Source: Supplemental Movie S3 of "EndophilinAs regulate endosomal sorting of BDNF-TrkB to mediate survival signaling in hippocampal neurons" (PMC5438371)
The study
The authors ask whether EndophilinAs, proteins that can bend membranes and are known from endocytosis at the plasma membrane, also have a role at endosomes, and whether BDNF, which activates the receptor TrkB, affects this. They use cultured cells and neurons from mice lacking all three EndophilinAs.

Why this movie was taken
It is the no-BDNF member of a pair with Movie S4 (with BDNF). Mouse embryonic fibroblasts from EndophilinA triple knockout mice were co-transfected with GFP-tagged EndophilinA2 (green) and RFP-tagged Lamp1 (red), a marker of late endosomes/lysosomes; yellow or orange means overlap. Unstimulated cells received carrier solution (PBS with albumin) instead of BDNF. Live TIRF microscopy, which favours signal near the coverslip, 100x objective; single merged panel, 36 frames. The movie legend gives 5 s between frames, but the methods give 10 s over 5 min, so the timing is uncertain. No clock or scale bar is visible.

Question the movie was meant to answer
Without added BDNF, where are the EndophilinA2 and Lamp1 signals relative to each other, and how do they behave over time?

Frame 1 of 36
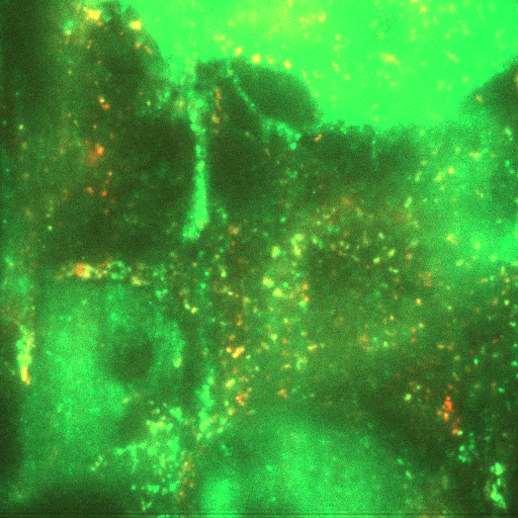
These fibroblasts lack all three of their own EndophilinAs, so the only EndophilinA they contain is the reintroduced EndophilinA2-GFP. EndophilinA2 is a largely cytosolic protein whose BAR domain binds and bends membrane, and whose SH3 domain recruits partners such as dynamin and synaptojanin during endocytosis. Lamp1-RFP sits in the limiting membrane of late endosomes and lysosomes, which receive endocytosed cargo and move along microtubules. With carrier instead of BDNF, the movie tests whether EndophilinA2 associates with these organelles without added ligand, and whether any association lasts.

Already at the start, EndophilinA2 is divided between a soluble pool and discrete puncta. Expression differs greatly between cells: one is flooded with diffuse protein, while its dimmer neighbours show individual spots and a thin, EndophilinA2-rich process, perhaps a retraction fibre or protrusion. In the crowded central region about 60% of Lamp1 puncta coincide with an EndophilinA2 punctum, against about 3% expected by chance, so EndophilinA2 lies on or beside many late endosomes/lysosomes without BDNF. Other puncta have mainly EndophilinA2, possibly endocytic sites or earlier endosomes, and a few clusters are mainly Lamp1. In the brightest cell, soluble EndophilinA2 saturates the image and would make any Lamp1 organelle look double-labelled, so dimmer cells are the better evidence. Crowding alone does not explain the overlap; joint movement would show whether the two markers also travel together.

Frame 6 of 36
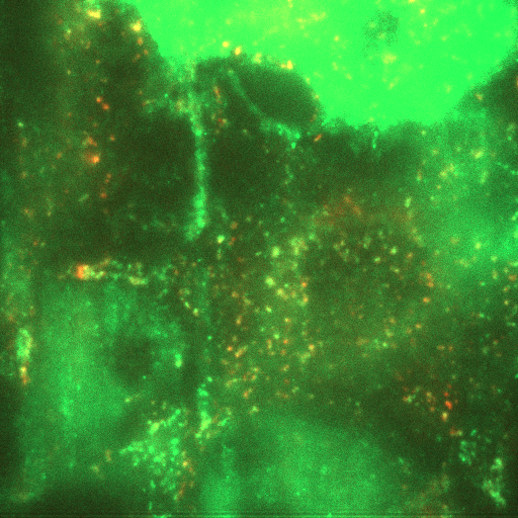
Late endosomes/lysosomes are moving without BDNF, but on two different timescales. In the crowded central region, small Lamp1 puncta, many also carrying EndophilinA2, change position and grouping between frames. A bright double-labelled group there disperses, and the Lamp1-rich cluster in the lower-right cell loosens into separate spots. This fits short microtubule-based runs and pauses, though organelles leaving the TIRF field could look similar. By contrast, the large Lamp1 body and its chain of mixed puncta along a cell edge barely move, so they are probably tethered or confined.

EndophilinA2 largely follows the moving organelles. When a central Lamp1 spot steps to a new position between frames, the EndophilinA2 signal shifts the same way in nearly nine cases out of ten, against about half at neighbouring control positions. Many moving late endosomes/lysosomes therefore carry EndophilinA2 or something attached to them that does, which chance crossing would not produce.

The thin process dims without retracting. Diffuse EndophilinA2 fades in every cell that can be measured at nearly the same rate, and this bleaching, rather than protein leaving membranes, probably explains why the saturated EndophilinA2 patch beside the central puncta now resolves into separate spots.

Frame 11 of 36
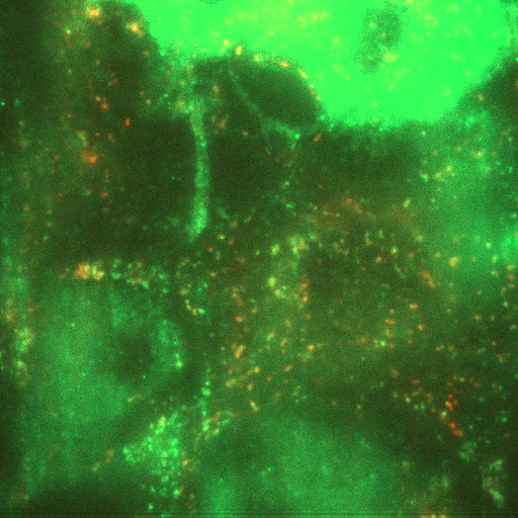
Late endosomes/lysosomes still differ in mobility and in how much EndophilinA2 they carry, and one double-labelled cluster loses most of its Lamp1. At the outer margin of the left-hand cell, a cluster has separated into an EndophilinA2-rich part and a Lamp1-rich tail. The Lamp1 peak in the tail falls by about 70% within these five frames, far more than Lamp1 spots elsewhere, while EndophilinA2 there stays bright. The Lamp1 organelles have probably dispersed or moved out of the TIRF field, leaving a structure with more EndophilinA2 than Lamp1.

The reverse happens in the lower-right cell. Lamp1-positive organelles line up outward from the cluster, and Lamp1 nearly doubles at the outer end of the line while EndophilinA2 there falls, which fits arrival of EndophilinA2-poor organelles along a shared microtubule track. A short chain of double-labelled puncta beside the left-hand cell keeps both markers in every frame while its lower end bends into a hook. This strengthens the case for EndophilinA2 on, or tethered to, Lamp1 organelles without BDNF, though the resolution cannot separate these.

The large Lamp1 body stays in place but divides into adjacent lobes, probably clustered organelles shifting slightly rather than fission. The dense EndophilinA2 patch persists. A crescent of EndophilinA2 beside the dark zone in the left-hand cell becomes clearer, mainly because the saturated cell around it is bleaching.

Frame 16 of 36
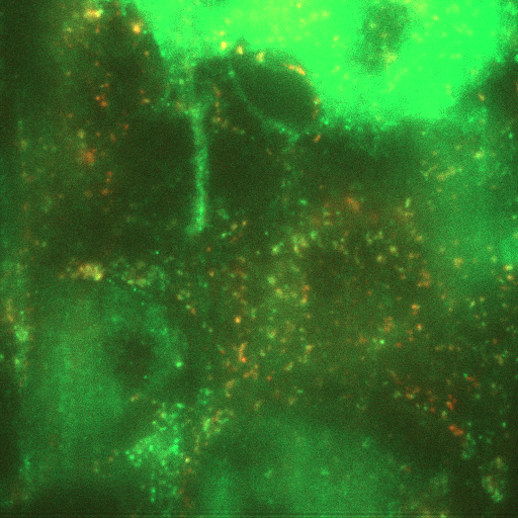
Late endosomes/lysosomes keep rearranging over short distances without BDNF, with no net shift of EndophilinA2 onto or off them. The double-labelled chain beside the left-hand cell loses its hook, straightens and then breaks into fainter spots, so the shared group was transient. Separation along microtubules or movement out of the TIRF field could both explain this. At the edge of the brightest cell, two elongated Lamp1-positive bodies meet end to end and by the last two frames form one longer structure, either by fusion or by simple contact. In the lower-right cell, Lamp1-rich organelles with little EndophilinA2 hold their outward line, so they have probably paused on or near their track. The large Lamp1 body stays anchored as a group, but its brightest point passes from one lobe to the next, so organelles are probably being exchanged or moved within the cluster.

The EndophilinA2 crescent flickers in texture from frame to frame without losing brightness relative to its cell, and a bright spot at its edge stays fixed; a restless area of membrane near the coverslip is more likely than a stable coat. A fine row of EndophilinA2 puncta appears along the left-hand cell's upper margin, perhaps sites on the plasma membrane. The dense EndophilinA2 patch has only weak Lamp1 apart from a few spots at its side, so much punctate EndophilinA2 lies outside late endosomes/lysosomes.

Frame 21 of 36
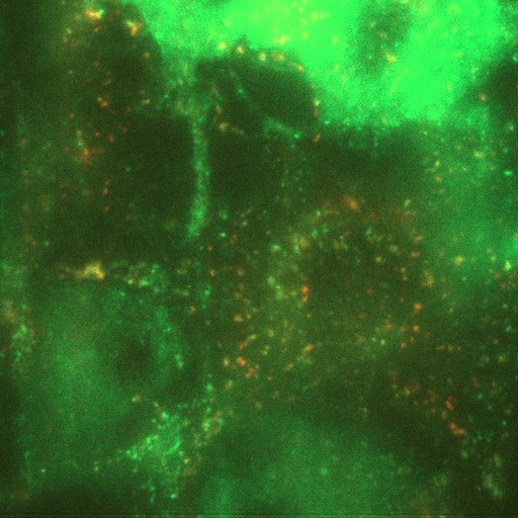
Late endosomes/lysosomes remain mostly local without BDNF, and EndophilinA2 shows no lasting shift toward them. The mixed-label elongated structure at the edge of the brightest cell stretches, is held for a frame by a thin bridge, and then resolves into two spots; this could be a tubule dividing or adjacent organelles separating. A curved group in the central region likewise breaks, leaving a Lamp1-rich piece and a segment whose far tip is richer in EndophilinA2. The large Lamp1 body and the lower-right line hold their places.

EndophilinA2 outside Lamp1 organelles also changes. Its dense patch loses distinct puncta and becomes a hazier area with short curved streaks, perhaps membrane folds, tubules or a remodelling cell edge at the coverslip. The strand crossing the dark gap thins and becomes discontinuous, leaving a short broader segment. The fine row on the left-hand cell's upper margin loses its alignment, but individual puncta there hold fixed positions for several frames. They are therefore not all momentary bursts; longer-lived endocytic sites or vesicles held at the membrane are possible, and only an endocytic marker could tell. The crescent in the same cell brightens again. Continued dimming of the brightest cell still fits bleaching.

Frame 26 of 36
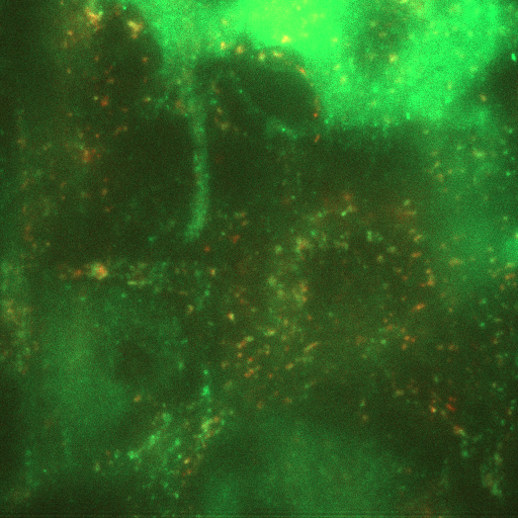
An EndophilinA2-rich carrier parts from a late endosome/lysosome, the clearest such event so far without BDNF. At the upper edge of the central region, EndophilinA2 first brightens on a Lamp1-rich body, then moves off within one frame, becomes much brighter, and comes to rest about two spot-widths away. A weaker Lamp1 signal appears at the resting place together with it, where there was none before, while the body itself dims somewhat. The spot therefore seems to be a small double-labelled organelle and not EndophilinA2 alone. It could have budded or split from the larger body, or be a separate organelle that had been lying against it; the brightening could be EndophilinA2 recruitment or a move closer to the coverslip.

Elsewhere, the large Lamp1 body stays anchored and becomes rounder, probably as its clustered organelles regroup. The lower-right organelles remain near their line, but Lamp1 at its outer end weakens. The dense EndophilinA2 patch loses its haze and resolves again into puncta and short streaks, while spots in the adjacent column brighten, so the patch fluctuates rather than disassembling. The strand across the dark gap becomes traceable again before fading, so its earlier break was not permanent.

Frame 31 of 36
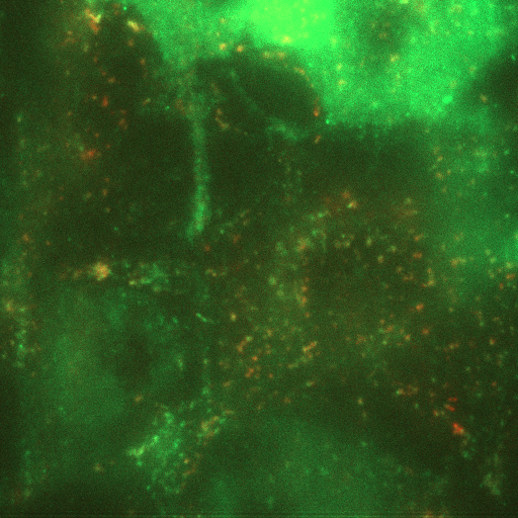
The EndophilinA2-rich carrier at the upper edge of the central region returns to the late endosome/lysosome it had left. It stays bright beside the body for about four frames, slides back toward it along the line of its departure, and then becomes too close to resolve from it. EndophilinA2 dims as the two meet, while Lamp1 in the body brightens, as expected if two Lamp1-bearing organelles now overlap. Going out and back along one line fits a carrier that is tethered to the body or running on a shared track, more than one simply passing. Docking, fusion or one organelle lying over the other would all look like this.

In the lower-right cell, the loose Lamp1-rich group at the end of the line gathers into a compact cluster nearly twice as bright, with no rise in EndophilinA2, probably by short convergent movements or by settling nearer the coverslip. Lamp1 organelles can therefore cluster without visible EndophilinA2 enrichment.

EndophilinA2 also gathers away from Lamp1: a patch builds near the brightest cell's margin, and a spot near the left-hand cell becomes a short streak, possibly a tubule or a moving carrier. The dense patch becomes mesh-like again, consistent with continuing fluctuation.

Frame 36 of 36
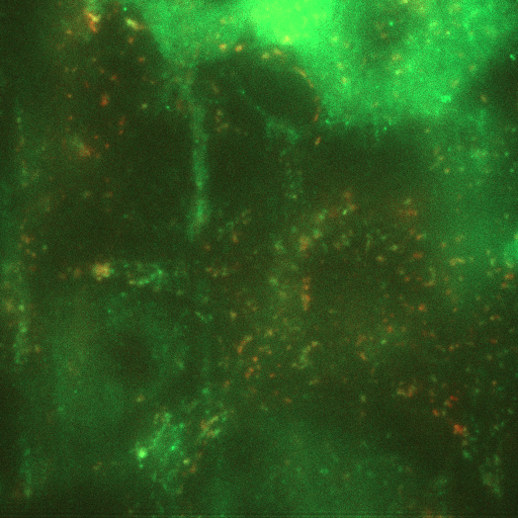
The EndophilinA2-rich carrier at the upper edge of the central region leaves the late endosome/lysosome a second time. It first lies fully over the body, then brightens sharply about two frames in as it moves off, and settles at almost the same place as on its first excursion, again with a weaker Lamp1 signal, where it dims a little. Separation this soon after they met weakens complete fusion as the reading of that meeting. A tethered carrier, back-and-forth motion on one track, or brief partial fusion remain possible, and a second carrier cannot be excluded.

In the dense patch, an EndophilinA2 streak at one corner condenses into a bright, compact spot by about the third frame and stays. Lamp1 gathers into the same spot at a little under half the EndophilinA2 intensity, so this is probably a mixed cluster of membranes, not EndophilinA2 alone. The streak near the left-hand cell fades, while puncta flicker along the brightest cell's margin, perhaps at endocytic sites.

The large Lamp1 body stays fixed. The lower-right cluster also holds its place, but its Lamp1 signal peaks about two frames in and then falls by nearly half. Overall, without BDNF, about half of Lamp1 puncta outside the brightest cell coincide with EndophilinA2, as at the start, so there is no visible shift onto them; only comparison with the BDNF movie can show whether ligand changes this.

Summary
EndophilinA2 exchanges between cytosol and curved membranes, while Lamp1 marks late endosomes/lysosomes that microtubule motors can move or tethers can hold. The film lasts about 3 min at 5 s per frame, or 6 min at 10 s. At the start, EndophilinA2 is both diffuse and punctate, and many central puncta carry both markers. By frame 11 (50 or 100 s), a double-labelled cluster at the outer margin of the left-hand cell has lost most of its Lamp1 but not its EndophilinA2, and Lamp1-rich organelles in the lower-right cell form an outward line; these gather into a compact cluster that is brightest at frame 33. The large Lamp1 body stays in place, but its brightest part passes between adjacent lobes (frames 10–13) before it rounds up by frame 26. From frame 24 (115 or 230 s), an EndophilinA2-rich carrier leaves a Lamp1 body in the central region, returns to it and leaves again. The dense EndophilinA2 patch shifts between puncta, haze, streaks and mesh. EndophilinA2 signal dims at a similar rate in all unsaturated cells and Lamp1 dims less, probably largely through bleaching, so the apparent shift toward Lamp1 is not evidence of recruitment.

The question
Mostly answered. Without added BDNF, about half of Lamp1 puncta outside the brightest cell coincide with an EndophilinA2 punctum, against about 2% expected by chance, and this holds from frame 1 to frame 36 (56% and 55%). Only about a quarter of EndophilinA2 puncta coincide with Lamp1, as the dense patch shows, and lower-right Lamp1 organelles carry little EndophilinA2. The association moves: when central Lamp1 spots step between frames, EndophilinA2 usually shifts with them (86% of steps, against about half by chance). Both pools mostly rearrange locally and no cell-wide redistribution is visible. Diffraction-limited merged images cannot distinguish shared membrane from attached neighbours. This movie alone cannot show what BDNF changes; serum or cell-derived factors could also matter.

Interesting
1. A small double-labelled, EndophilinA2-rich carrier moves about two spot-widths off a Lamp1 body, returns and leaves again (frames 24–36). It could be tethered, oscillating on one track, or joining and separating. Confidence is high for the movement, moderate that it is one carrier, low for mechanism. Faster simultaneous two-channel imaging, paired TIRF and widefield, and BAR-domain mutants would test it. Overexpressed endophilin can delay membrane fission (PMC5663480), so endogenous tagging matters.

2. The dense EndophilinA2 patch changes between puncta and mesh, and a compact spot with both EndophilinA2 and Lamp1 forms at one corner by frame 34. It may be a remodelling membrane or tubule network, or an overexpression effect. Confidence is high for the change, low for identity. Membrane dye, clathrin, dynamin and Rab5 markers and correlative electron microscopy would help.

3. Two elongated Lamp1 bodies at the brightest cell's edge join by frame 15, stretch to a thin bridge at frame 20 and part at frame 21. This could be fusion followed by tubule division, or organelles touching and separating. Confidence is high for the shapes, low for fusion or fission. A content marker that mixes only on fusion, with dynamin imaging, would distinguish these. The dark zone in the brightest cell is not a similar event: it is faintly present from frame 1, and its apparent spread follows loss of saturation.

